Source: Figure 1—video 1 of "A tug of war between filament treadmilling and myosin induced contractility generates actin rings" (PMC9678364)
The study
The authors combine molecular simulations of actin networks with live imaging of Jurkat T cells to ask how actin filament turnover and myosin II activity affect the organisation of the actin network.

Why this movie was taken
It is the basic description of untreated cells, made before any simulation or drug experiment. A live Jurkat T cell (human T cell line) spreads on glass coated with activating anti-CD3 antibody and is imaged by time-lapse TIRF microscopy, which shows only the part of the cell close to the glass. Single merged panel: magenta is tdTomato-F-tractin, an indirect reporter of F-actin; green is MLC-EGFP, myosin light chain, reporting non-muscle myosin II; overlap looks white. No drug is added. The printed clock runs from 00:00 to 19:58, apparently min:s. The caption says it gives time since seeding, but the cell is already spread at 00:00, so the true zero is unsure. Frame interval in the file is not stated. Scale bar 10 µm.

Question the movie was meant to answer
How are F-actin and myosin II distributed across the cell's contact with the activating glass, and does this change over time?

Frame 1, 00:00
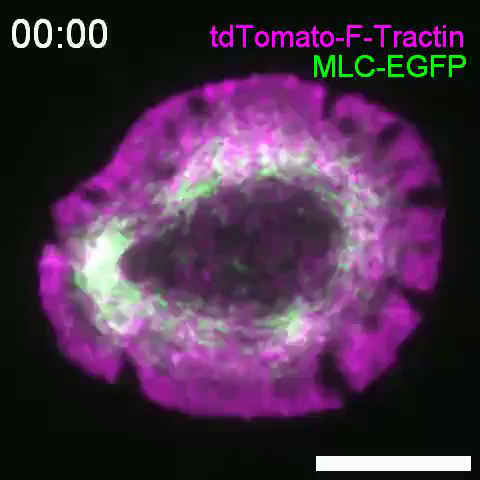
The Jurkat cell treats the anti-CD3 glass as an antigen-presenting surface, and it has already built the concentric actin cytoskeleton of an immune synapse. In such contacts, T-cell receptor signalling is known to drive Arp2/3-branched actin assembly at the rim, which pushes the membrane outward and flows back toward the centre. In Jurkat cells, formins at the same outer edge supply linear filaments that bipolar myosin II gathers into concentric arcs further inward (PMC5560663), before they disassemble. The movie asks whether this arrangement holds as actin turns over and myosin contracts.

Here the cell is spread to roughly 25 µm. F-tractin fills a broad outer band with almost no MLC, as expected of a lamellipodium driven by polymerisation rather than contraction. This band is cut by several radial clefts, perhaps places where protrusion has locally failed or the edge has pulled back. Inside it, F-actin and myosin II overlap in a nearly closed ring with short strands running partly along its circumference, probably contractile bundles. The ring is uneven: MLC is densest at one end of the oval centre, and in places lies at the ring's inner edge. The centre holds little of either reporter, suggesting actin clearance, though membrane lifted from the glass would also look dim in TIRF. Flow and contraction cannot be judged from one frame.

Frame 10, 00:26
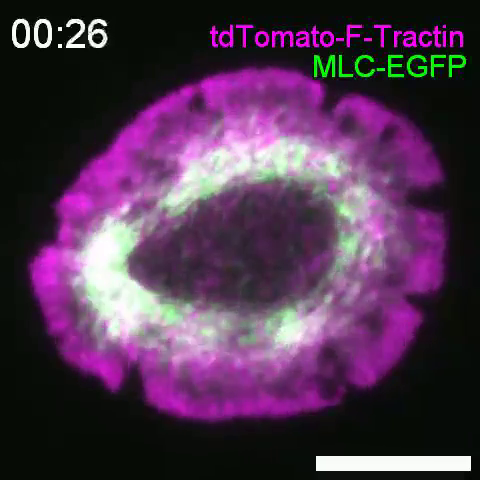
The cell keeps pushing its rim outward while its inner actomyosin flows the other way and myosin II builds up in the ring, so protrusion and contractile assembly run side by side. On the flank beside the densest MLC patch, the lamellipodium fills its shallow concavity and small gaps, and the neighbouring lobe advances roughly half a micrometre. Local actin polymerisation is the likely driver. The notch between these lobes becomes shallower, whereas several other clefts persist, so protrusion recovers only in places.

Inside, MLC and F-tractin textures move together toward the centre, at about 25 nm/s in the outer ring and slowing to about 14 nm/s at the inner border. Both signals also rise, the dense patch extends along the ring as a thicker crescent, and its inner border creeps about half a micrometre inward, which this flow could account for. The slowing lets material pile up near the border. Myosin recruitment onto arriving actin would add to it; closer contact with the glass could also add brightness in TIRF. The outer band stays nearly free of MLC, supporting the zonation described earlier.

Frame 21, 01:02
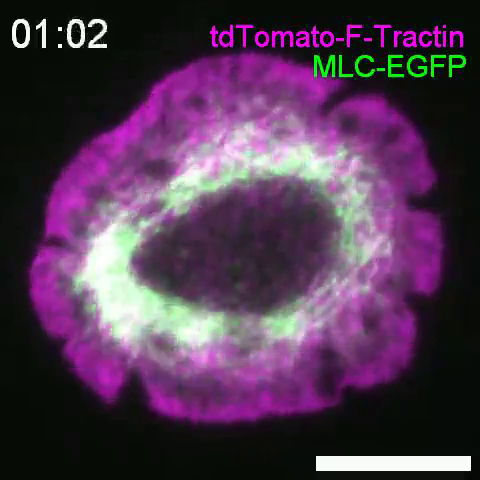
The cell now protrudes unevenly, with strong advance on one side and slight retreat on the other, while myosin II keeps assembling inside. The F-tractin rim along the upper side advances about 1 µm, and the lobe above the dense myosin end by roughly half that. The edge between them lags, leaving a shallow concavity. The opposite flank pulls back by up to half a micrometre, so actin polymerisation probably outpaces retrograde flow only in some sectors. Contrary to the recovery noted earlier, the notch near the dense myosin end reappears as a narrow slit where the lobe grows past it.

The MLC-rich crescent spreads and thickens along the lower side. Across the cell, toward the lower right, F-actin strands become more distinct and mostly follow the ring, consistent with tension aligning them into arcs. Yet the actin-poor centre barely changes size. Myosin accumulation is therefore not producing visible closure of the ring; arriving filaments and disassembly, or adhesion to the glass, could balance contraction.

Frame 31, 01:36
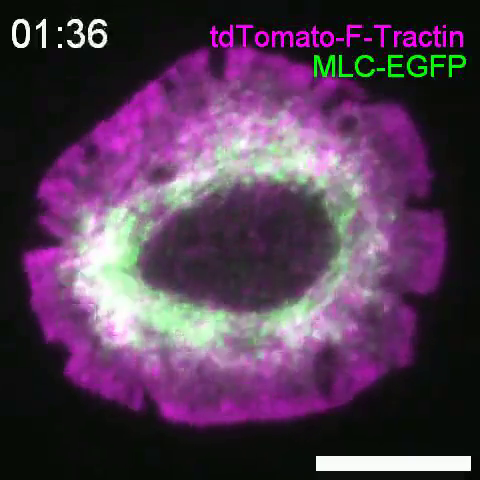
The cell refills its lagging flank while the lamellipodium is remodelled into a new pattern of lobes and gaps. On the upper-left side, the F-tractin rim advances about 0.5-1 µm, turning the concavity into a nearly straight front, mostly by 01:26. Branched actin assembly probably drives this, with membrane tension perhaps smoothing the front. Advance is not uniform: small actin-poor gaps open behind this edge and at the top, and the slit beside the dense myosin end widens into a wedge as the lobe below it pushes outward. At the upper right, a deep cleft mostly closes, leaving a small dark spot inside, so clefts can be bridged as well as opened.

Inside, myosin stops building up in the dense patch, which becomes patchier, with MLC weighted to its inner side and F-tractin to its outer side; MLC still rises slightly around much of the rest of the ring. Because the network flows inward, actin probably arrives before myosin loads onto it. Along the lower right, the MLC band becomes more continuous, yet the actin-poor centre keeps the same area, so inward flow must be balanced by disassembly at its border.

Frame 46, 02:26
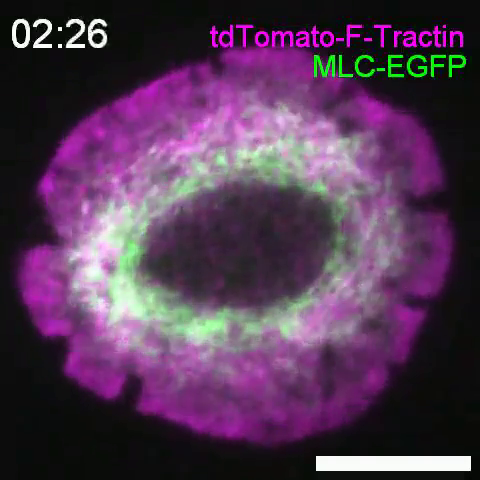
The cell shifts its strongest protrusion to the lower flank while the dense myosin II crescent begins to thin. The F-tractin rim there bulges outward by about 1.5 µm, mostly after 01:52, and the upper-right lobe gains nearly 1 µm, so the contact becomes rounder. Actin polymerisation probably drives this, but the deep wedge beside the crescent persists and the lower-left notch broadens, so lobes still advance separately.

The crescent loses its solid overlap but only part of its signal: MLC and F-tractin in its core each fall by roughly a tenth to a sixth, leaving MLC weighted toward a band at the inner border. The network there keeps flowing inward at about 12-25 nm/s, yet the inner band does not brighten, so filaments are probably dismantled at the border faster than flow and new assembly replace them; weaker contact with the glass is also possible. Elsewhere, notably at the right and upper left, the MLC-bearing zone spreads outward by about 1 µm into a finer mesh of ring-following strands. Since the network itself moves inward, this spread requires new myosin assembly farther out. The actin-poor centre hardly shrinks, which supports a ring that is continuously fed and dismantled.

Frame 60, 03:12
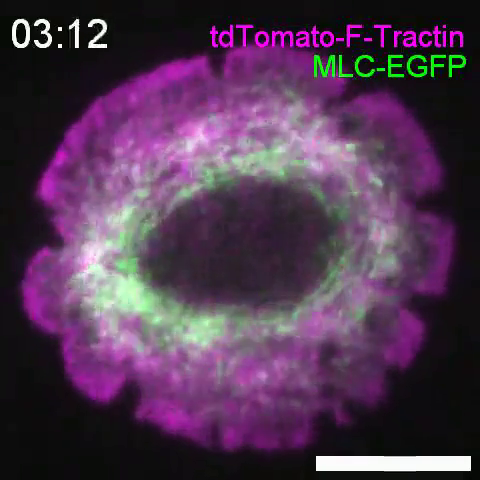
The cell's protrusive rim breaks up into more separate lobes, while its inner actomyosin resolves into finer arcs. Along the lower flank, the smooth F-tractin front becomes scalloped with new clefts, mostly after 02:48. Further toward the lower right, gaps deepen between lobes, and clefts at the top and upper right also open. The upper-left edge still advances by roughly 0.5 µm, leaving a brighter rim with sparser F-actin behind it, and several lobes show a similar pattern. Actin assembly is probably concentrated at the edge, with filaments thinning as they flow inward or disassemble, although slight lifting from the glass could contribute.

At the left end, the compact inner MLC band loosens into strands, while the densest myosin now sits along the ring's lower-left part. Thin strands following the ring become clearer at the upper left and lower right, consistent with myosin tension aligning filaments. The actin-poor centre keeps nearly the same size, so this reorganisation again occurs without net closure.

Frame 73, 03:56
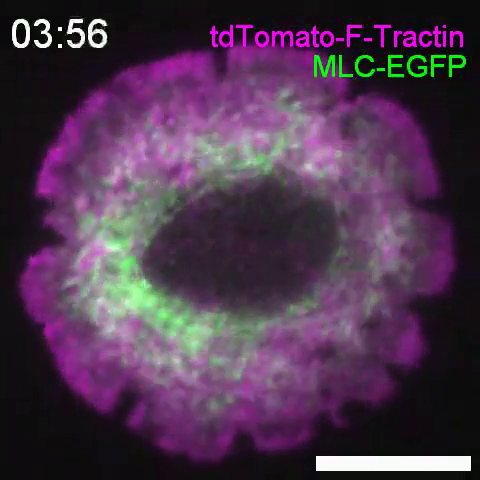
The cell keeps myosin II in one sector of its ring while the arcs elsewhere come apart, so the aligned bundles seen earlier were short-lived. The fine MLC-rich arcs bordering the actin-poor centre on its right and lower-right sides fade, with MLC falling by about a third on the right, while the left end holds and the lower left falls only slightly. MLC there forms a compact inner band with less F-tractin overlap. The sector therefore stands out because it loses less myosin, not because it visibly gathers more. Since the network keeps flowing inward, faster dismantling or poorer resupply on the right would explain the difference, although local changes in contact with the glass could contribute.

Across the upper left and along the bottom, the mixed actin-myosin zone becomes a broader, speckled mesh reaching 0.5-1 µm closer to the rim. Because its texture moves toward the centre, not outward, new myosin assembly farther out is the likely cause.

At the rim, the lower-left lobe and part of the lower flank advance by roughly 0.5-1 µm, and a new cleft splits the lower front. The wedge at the left deepens, while F-actin partly refills gaps at the lower right. The centre changes shape slightly but does not close.

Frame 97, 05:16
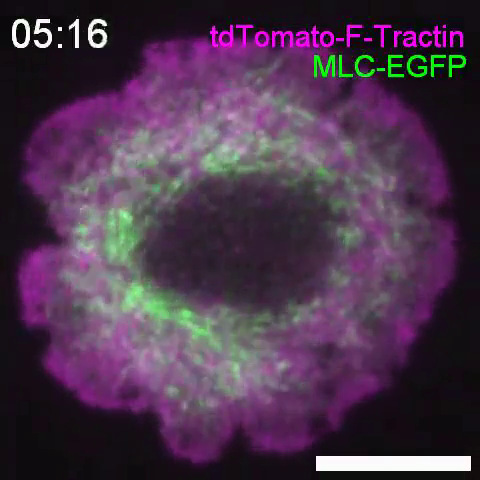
The cell splits its one-sided myosin II band into separate bundles and rebuilds arcs elsewhere, so the concentration in one sector was temporary. By about 04:36, MLC at the left end stands apart as a compact block, later showing fine strands parallel to the ring. Below it, the broad MLC band narrows into a slim bundle, mostly after 04:48. Tension aligning filaments while unbundled actin and myosin turn over would explain this. MLC also gathers along the upper and right inner borders, and long arcs sweep across the upper right by 05:02, so dismantled sectors can be rebuilt. The actin-poor centre still does not close.

At the rim, the upper-left and top lobes advance about 1 µm, opening a broad notch between them. The lower-right clefts largely fill into a smoother front, while part of the lower-left edge recedes. Polymerisation probably wins locally, since the wedge beside the myosin block persists throughout; whether myosin's pull holds it open cannot be told from this movie.

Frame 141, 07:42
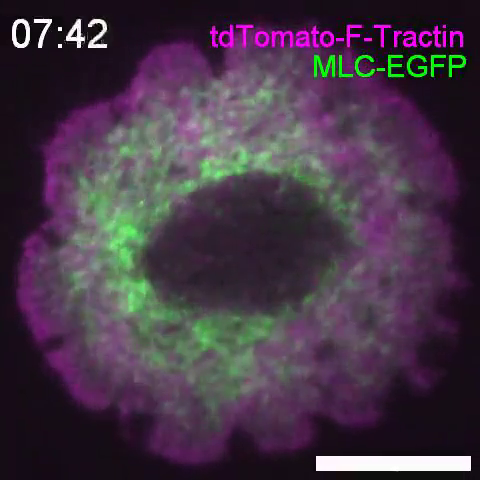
The cell feeds its ring by inward flow and keeps replacing the arcs, while its MLC-poor lamellipodium narrows on the upper left. The actomyosin network moves toward the centre at about 19 nm/s in the middle of the ring and 7-8 nm/s at the inner border, about a third slower than in the first minutes. At the upper left the rim retreats by 0.5-1 µm while the outer limit of MLC shifts outward by less than half a micrometre, so weaker protrusion explains more of the narrowing than myosin spreading does. On the right, MLC does extend outward by about 0.7 µm, probably by new assembly. F-tractin also dims overall, so bleaching could exaggerate the change.

Along the inner border, arcs keep turning over. The slim lower-left bundle thickens, breaks into patches and loosens into a mesh, mostly after 06:06. A long MLC arc forms along the upper border, then becomes patchy. The block at the left end disperses and dense MLC gathers there again by 07:42. The actin-poor centre becomes sharper and slightly pointed on the right without closing.

F-actin largely refills the long-lived left wedge, leaving a shallow notch and small gap. Because dense myosin returns beside it, myosin's pull alone probably did not hold it open. Meanwhile new clefts split the top and lower right.

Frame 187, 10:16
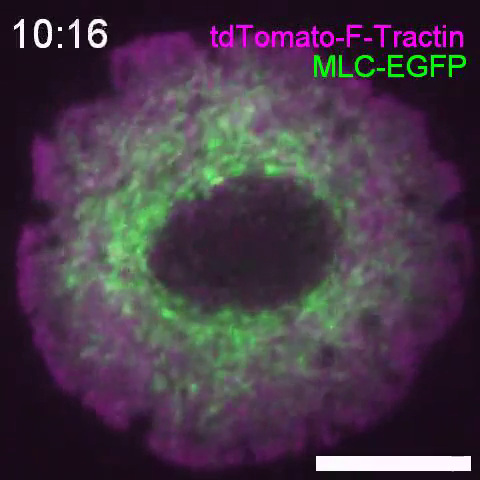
The cell redistributes myosin II around its inner ring while its lower protrusions merge, so contractile assembly becomes less one-sided. The dense MLC block at the left end first compacts at 08:08, then loosens into a broader band of oblique strands and shifts toward the upper left. There MLC strands form well outside the border and travel inward with the network, at roughly 12-18 nm/s and slowing to about 7 nm/s at the border. Bundles brighten along the upper border by 09:26, and MLC gathers again at the lower right. Delivery by flow, together with local assembly and disassembly, would explain this better than one lasting cable.

The actin-poor centre shortens by nearly 1 µm, mainly as its pointed right end rounds off and MLC-bearing actin borders it. This is slight net closure, about 5% in area, from contraction or filament infill.

At the rim, clefts along the bottom and lower right largely fill, probably through renewed polymerisation. The upper-left edge advances about 1 µm in places, partly reversing the narrowing of the MLC-poor zone, but the left wedge reopens from 08:08 and persists as the myosin beside it loosens.

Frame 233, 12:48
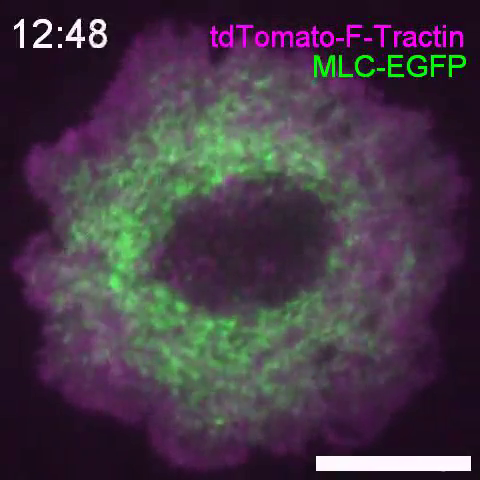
The cell again gathers myosin II at the left end of its ring and then lets it loosen, so this sector repeatedly builds and dismantles dense actomyosin. MLC compacts there by 11:06, is tightest around 11:32-11:58, and afterwards breaks into patches. The lower-left band meanwhile loosens from a compact inner border into a wide, speckled mesh. Bipolar filaments probably contract locally while actin turnover prevents a lasting cable.

By 12:48 the left-end MLC sits slightly outside the inner border, with dimmer actin between it and the centre. The centre's left border blurs and moves inward by about half a micrometre, and faint F-tractin spots appear inside. Because myosin does not lead this border, actin infill, or membrane settling toward the glass, explains it better than constriction.

At the rim, the upper-left edge retreats by over 1 µm, reversing its advance, and the left wedge widens. The right-hand cleft fills, so protrusion remains locally controlled.

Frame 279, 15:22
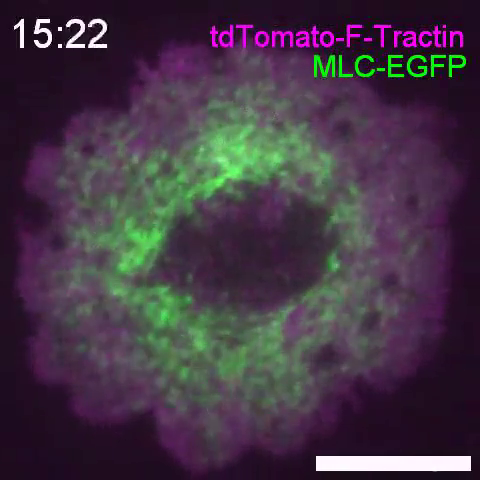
The cell pulls its loose myosin II mesh into tighter bundles beside the actin-poor centre and narrows that centre by about a tenth in area. MLC at the left end, set back from the inner border at 12:48, condenses against it by about 14:06. Strands along the upper-left border then align into a narrow band by 14:56, and MLC gathers at the top of the ring by 15:22. The MLC-bearing border on the left, upper left and top moves inward by 0.5-1 µm and straightens, while the lower border stays put. A band under tension would behave this way, but filaments arriving with the inward flow, now about 13 nm/s in mid-ring, could also fill in here.

Between 13:28 and 14:06 a thin MLC-poor seam runs from the centre's pointed left end toward the left wedge, parting the upper and lower limbs of the ring. MLC drops by about a quarter across it while F-tractin does not, so myosin is locally missing from actin that remains continuous. F-tractin patches persist in the upper part of the centre without matching MLC.

At the rim, the upper-left flank refills in places and the left wedge mostly closes, while the top retreats by over 1 µm. Two actin-poor holes on the right hold their position while the network flows past, so they probably mark fixed spots on the glass or lifted membrane.

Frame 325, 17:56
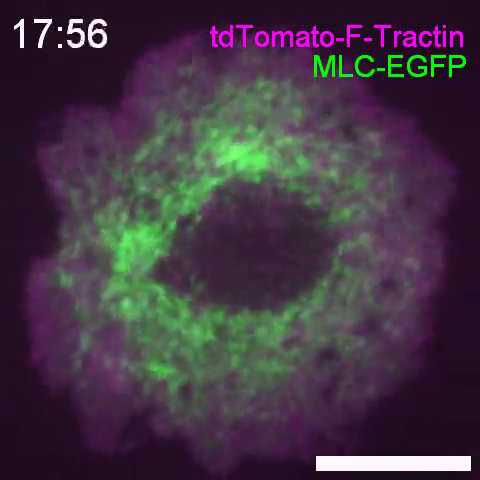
The cell condenses myosin II again at two places on its ring, the left end and the top, and its rim collapses inward beside one of them. At the left end, the thin MLC band thickens into a broad dense patch by 16:38. The top bundle first loosens into mesh, then compacts by 17:28. A slanting MLC band re-forms between the two along the upper-left inner border, consistent with local contraction of newly assembled or inflowing filaments. MLC also fills in below the centre, forming a more even lower border. The network still flows inward, at about 13 nm/s in mid-ring and 5-6 nm/s at the border, yet the centre keeps its area, so disassembly there must roughly match supply.

The left rim retreats by about 2 µm, mostly after 17:06, reopening the wedge next to the dense patch. Because myosin gathers first and strands briefly extend from it toward this edge, its pull may contribute here, though weaker polymerisation would also fit. Elsewhere the top and lower right advance, so protrusion remains local. The two main actin-poor holes on the right stay where they were as the network passes them.

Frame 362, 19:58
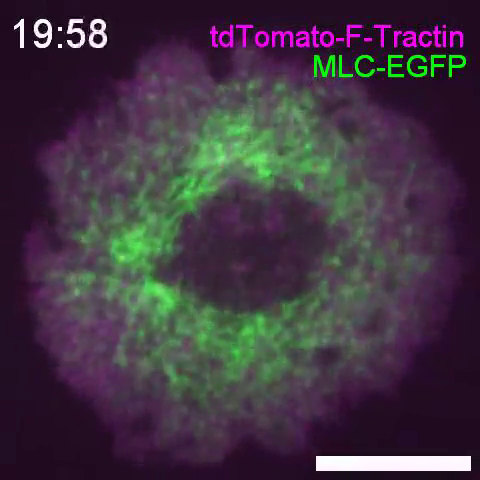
The cell loosens its two dense myosin II sites and refills the left rim, while the overall zonation stays the same. The top MLC bundle opens into oblique strands spread over a wider mesh, mostly after 18:56. The left-end patch shrinks, and a small compact bundle forms just below it by 19:58. MLC also gathers below the centre, so filament turnover has again relocated contractile assembly.

The inward flow has become slow, about 12 nm/s in mid-ring and 5 nm/s at the inner border, less than half its early speed. Weaker polymerisation, weaker myosin pulling or stronger coupling to the glass could each do this. The actin-poor centre shortens by about half a micrometre as its right end rounds off and MLC-bearing actin borders it, without a clear loss of area.

At the left, the lobe below the wedge advances and narrows it while the patch is still dense, weakening my earlier suggestion that myosin's pull collapsed this rim. The upper-left notch fills, but new clefts open at the top and bottom.

Across the movie, a myosin-poor protrusive rim, an inward-flowing actomyosin ring and a cleared centre persist, although their bundles and lobes are continually rebuilt.

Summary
A Jurkat cell on anti-CD3 glass maintains a synapse-like actin cytoskeleton by continually rebuilding it. Branched polymerisation probably pushes out a myosin-poor rim. Behind it, myosin II joins F-actin in a ring around a centre poor in both. The ring flows toward the centre throughout, F-actin and myosin together, and slows as it approaches the inner border: from about 27 to 14 nm/s in the first minutes. By the end the same zones move at about 12 to 5 nm/s. The contact expands from roughly 26 by 22 µm at 00:00 to about 28 by 27 µm by 05:16. It then nearly stops growing, while lobes and clefts keep changing.

MLC first accumulates in a dense crescent at the left end (to 01:36), then thins gradually until about 05:16. Arcs and bundles form and dissolve along the inner border, and the left end condenses again around 08:08-08:28, 11:06-11:32 and 16:38. Between about 01:02 and 05:16 the MLC zone spreads outward by 2-4 µm at the bottom and upper left, against the inward flow, so new myosin must assemble farther out; its outer limit then shows no lasting trend. The centre widens slightly until about 06:30, then loses roughly a fifth of its area, most steeply from 12:48 to 15:22. Disassembly near the border therefore offsets most, but not all, of the inflow. Force was not measured.

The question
F-actin fills most of the contact, including an outer rim with little MLC. Myosin II lies mainly in the ring inside it, overlapping F-actin and often weighted toward the inner border, and the centre is depleted of both. The movie answers the distribution question clearly (00:00, 01:36).

It answers the question of change partly. The zonation persists at 19:58, but MLC moves from a compact, uneven ring to a wider speckled mesh, mostly by 05:16, while bundles keep relocating and the flow slows. F-tractin contrast falls about threefold as the background outside the cell rises, as expected if a bleaching signal is rescaled, so the growing relative weight of myosin and the weaker clearing of actin from the centre are uncertain. In the study's vehicle-treated cell the centre also shrinks by about a fifth over 8-9 minutes, but its flow does not slow; in its cell given the ROCK inhibitor Y-27632, flow falls to a few nm/s. Those are single cells. With one cell, indirect reporters and TIRF, this movie cannot show whether turnover or contraction causes its own changes.

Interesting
1. Myosin II repeatedly condenses at the left end of the ring, beside a recurring edge wedge, and around 13:28-14:06 a myosin-poor seam in continuous F-actin links the two. Local Rho signalling or adhesion could mark this site. I am confident of the recurrence, less of the link to the wedge. Imaging a RhoA sensor and an adhesion marker with MLC, then cross-correlating signals across cells, would test it.

2. The actin-poor centre shortens from about 13 to 10.5 µm, mainly at that same end, by 1.5-2 µm, with little change across its short axis. This could be local contraction or infill by inflowing actin. I am fairly sure of the shortening but not its cause. Local myosin inhibition and a membrane marker, with the flow tracked, would separate contraction, infill and lifting.

3. Two small actin-poor holes on the upper and lower right stay in place within about half a micrometre for nearly the whole movie, while the network flows past them. They could mark non-adhesive glass or fixed, lifted membrane; a fixed optical blemish is less likely because their outlines change. Interference reflection imaging of the same spots, before and after the cell moves away, would test this.

